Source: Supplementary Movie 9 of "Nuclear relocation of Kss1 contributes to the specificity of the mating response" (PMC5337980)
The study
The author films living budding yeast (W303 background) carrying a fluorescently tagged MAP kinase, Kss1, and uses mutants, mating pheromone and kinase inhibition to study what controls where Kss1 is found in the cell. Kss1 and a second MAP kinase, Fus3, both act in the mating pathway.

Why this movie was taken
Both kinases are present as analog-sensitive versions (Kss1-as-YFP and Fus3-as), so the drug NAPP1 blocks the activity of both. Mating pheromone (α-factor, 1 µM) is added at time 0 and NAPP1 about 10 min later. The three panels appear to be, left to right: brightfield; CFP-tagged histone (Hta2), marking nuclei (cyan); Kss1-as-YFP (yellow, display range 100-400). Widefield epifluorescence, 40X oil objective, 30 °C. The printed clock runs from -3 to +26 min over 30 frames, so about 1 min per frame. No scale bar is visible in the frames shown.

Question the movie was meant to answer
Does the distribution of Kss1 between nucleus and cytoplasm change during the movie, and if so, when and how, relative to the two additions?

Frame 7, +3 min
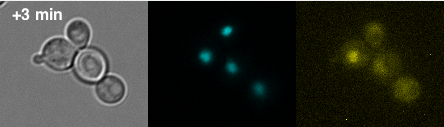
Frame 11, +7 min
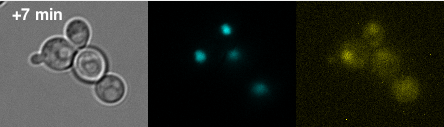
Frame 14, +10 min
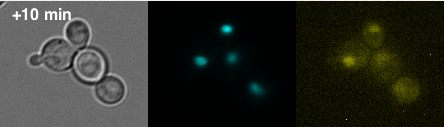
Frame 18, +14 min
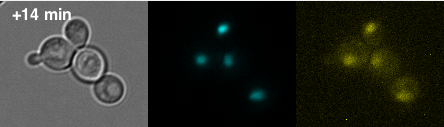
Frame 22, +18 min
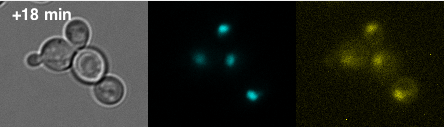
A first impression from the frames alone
Nuclear Kss1 rises within one or two frames of nominal NAPP1 addition, at least as fast as it left after pheromone. Between +10 and +12 min the Kss1-as-YFP peak strengthens over the Hta2-marked nucleus in all four cells, whatever their degree of earlier release. In the small unbudded cell the nucleus is equally sharp at +10 and +11, so focus does not explain the jump. NAPP1 blocks catalysis but should leave Ste7 able to phosphorylate Kss1, so exclusion appears to need continuing MAP kinase activity and not only upstream phosphorylation. The speed implies (inference) that opposing phosphatases or partner rebinding act within about a minute. An inhibitor-induced shape of Kss1 that binds nuclear partners more tightly is a real alternative.

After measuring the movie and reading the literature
Blocking two kinases quickly returns Kss1 to nucleus
In one movie, Kss1 moves back into the nucleus within one to two frames of blocking both mating kinases in all four cells and stays there in three; this is real, but it is the result the movie was made to show and the paper already plots it.

Kss1 normally sits in the yeast nucleus and spreads into the cytoplasm within minutes of pheromone. In these cells both mating kinases can be switched off by the drug NAPP1, added about ten minutes later. The first reader saw Kss1 return to all four nuclei within one or two frames.

What fails comes first. The claim that Kss1 returns at least as fast as it left is not supported: the two are nearly tied in this clip, and in the paper's population plot exit is steeper (read by eye). The return lasts in three cells of four. In the budded cell it is brief, and it fades as the nucleus leaves focus. The far cell sharpens in the very frame of the rise, so part of its size is optical.

The step itself is real. Relative to the histone signal, the rise from +10 to +12 is the largest of 25 two-frame steps in 4 of 4 cells, while off-nucleus Kss1 falls in 4 of 4. In the top cell the histone signal drops slightly as Kss1 jumps from 77 to 106, far above earlier frames of equal sharpness. Top, middle and far cells stay above their pre-drug maximum in 16 of 16 frames. None of five other movies shows such a late step, but none received an addition at that time, so the only control for that is the flat no-drug curve in Fig. 2g.

The movie shows movement; cause and mechanism come from elsewhere. That exclusion needs continuing kinase activity is well supported: the no-drug control is flat, non-phosphorylatable Kss1 still leaves if Fus3 works (Fig. 2c), and cells without Dig1 and Ste12 do not relocate Kss1 (Fig. 3a). The reader's alternative, a sticky drug-bound Kss1, is largely answered by Fig. 2e, where drugged Kss1-as leaves normally if Fus3 is wild type. The further inference, that phosphatases or rebinding act within about a minute, is untested: no phosphorylation was measured after the drug, drug entry is unknown, and return was not tried in anchor mutants or non-sensitive cells.

None of this is new. The paper states recovery in under five minutes and plots it in 607 cells. In 2015 a Fus3-as sensor was reported to return to baseline within seven minutes of NAPP1, with dephosphorylation placed on the minute scale (PMC4521377). Kss1's apparently quicker return is a small lead, confounded by strain, dose and reporter. The finding is real, expected and already published, so I score it low.

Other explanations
1) Refocus at drug addition. FOR: far-cell CFP 95 to 155 and middle-cell CFP 93 to 111 in the same frame. AGAINST: top cell rises with CFP slightly lower; effect at fixed CFP in 3 of 4 cells, weak in the far cell; hundreds of cells in Fig. 2g. About 3% as whole cause; likely contributes to far-cell amplitude.
2) Medium addition, solvent or spontaneous adaptation. FOR: slow pre-drug recovery in the top cell; Fig. 2g's green curve edges up to about 2.4 around the dashed line. AGAINST: 0 uM control flat to +20; 0 of 5 movies show a late step. The caption does not say whether the control well received solvent at +10. About 5%.
3) Inhibitor-bound Kss1-as binds nuclear partners more tightly. FOR: baseline N/C is higher with NAPP1, about 3.4 against 3.0 (Fig. 2e). AGAINST: with wild-type Fus3, NAPP1-treated Kss1-as still leaves after pheromone, to about 2.1 (Fig. 2e). About 4% as main cause; small contribution possible.
4) Off-target NAPP1 action. AGAINST: in the same Fig. 2e strain exit occurs under NAPP1. No mid-response non-as control. About 3%.

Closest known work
Nearest: PMC5337980 (source, opened): same experiment, result and activity interpretation; the one-frame onset is plotted, not put in words. Nearest independent: PMC4521377 (2015, opened at passages): Fus3-as in fus3 kss1 cells, NAPP1 10 min after pheromone, sensor back to baseline within 7 min; authors infer minute-scale dephosphorylation and note that measured activity falls more slowly than it rose, partly through drug entry. Differs: synthetic sensor, 10 uM drug, not Kss1. PMC2219999 (opened at passages): Fus3 shuttles by passive diffusion and is tethered by Dig1/Dig2; no inhibitor. PMC3104989 (opened at passages): Hog1 inhibitor given before stress prevents nuclear accumulation; other kinase and direction. Left as new: only per-cell detail in four cells.

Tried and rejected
Focus as whole cause (matched CFP; fixed-CFP fit): rejected for top and middle, only weakly for far, not rejected for a sustained change in budded. Saturation and background drift: rejected. Spontaneous late rise: 0 of 5 other movies. Overshoot above baseline: N/C exceeds the start in the top and far cells, but CFP-normalised mean and Fig. 2g show none; dropped. Budded cell failing to hold Kss1: coincides with CFP fading, so no cell-cycle claim. 'Return at least as fast as exit': near tie here, against it in Fig. 2g; dropped. The first call failed on an import.

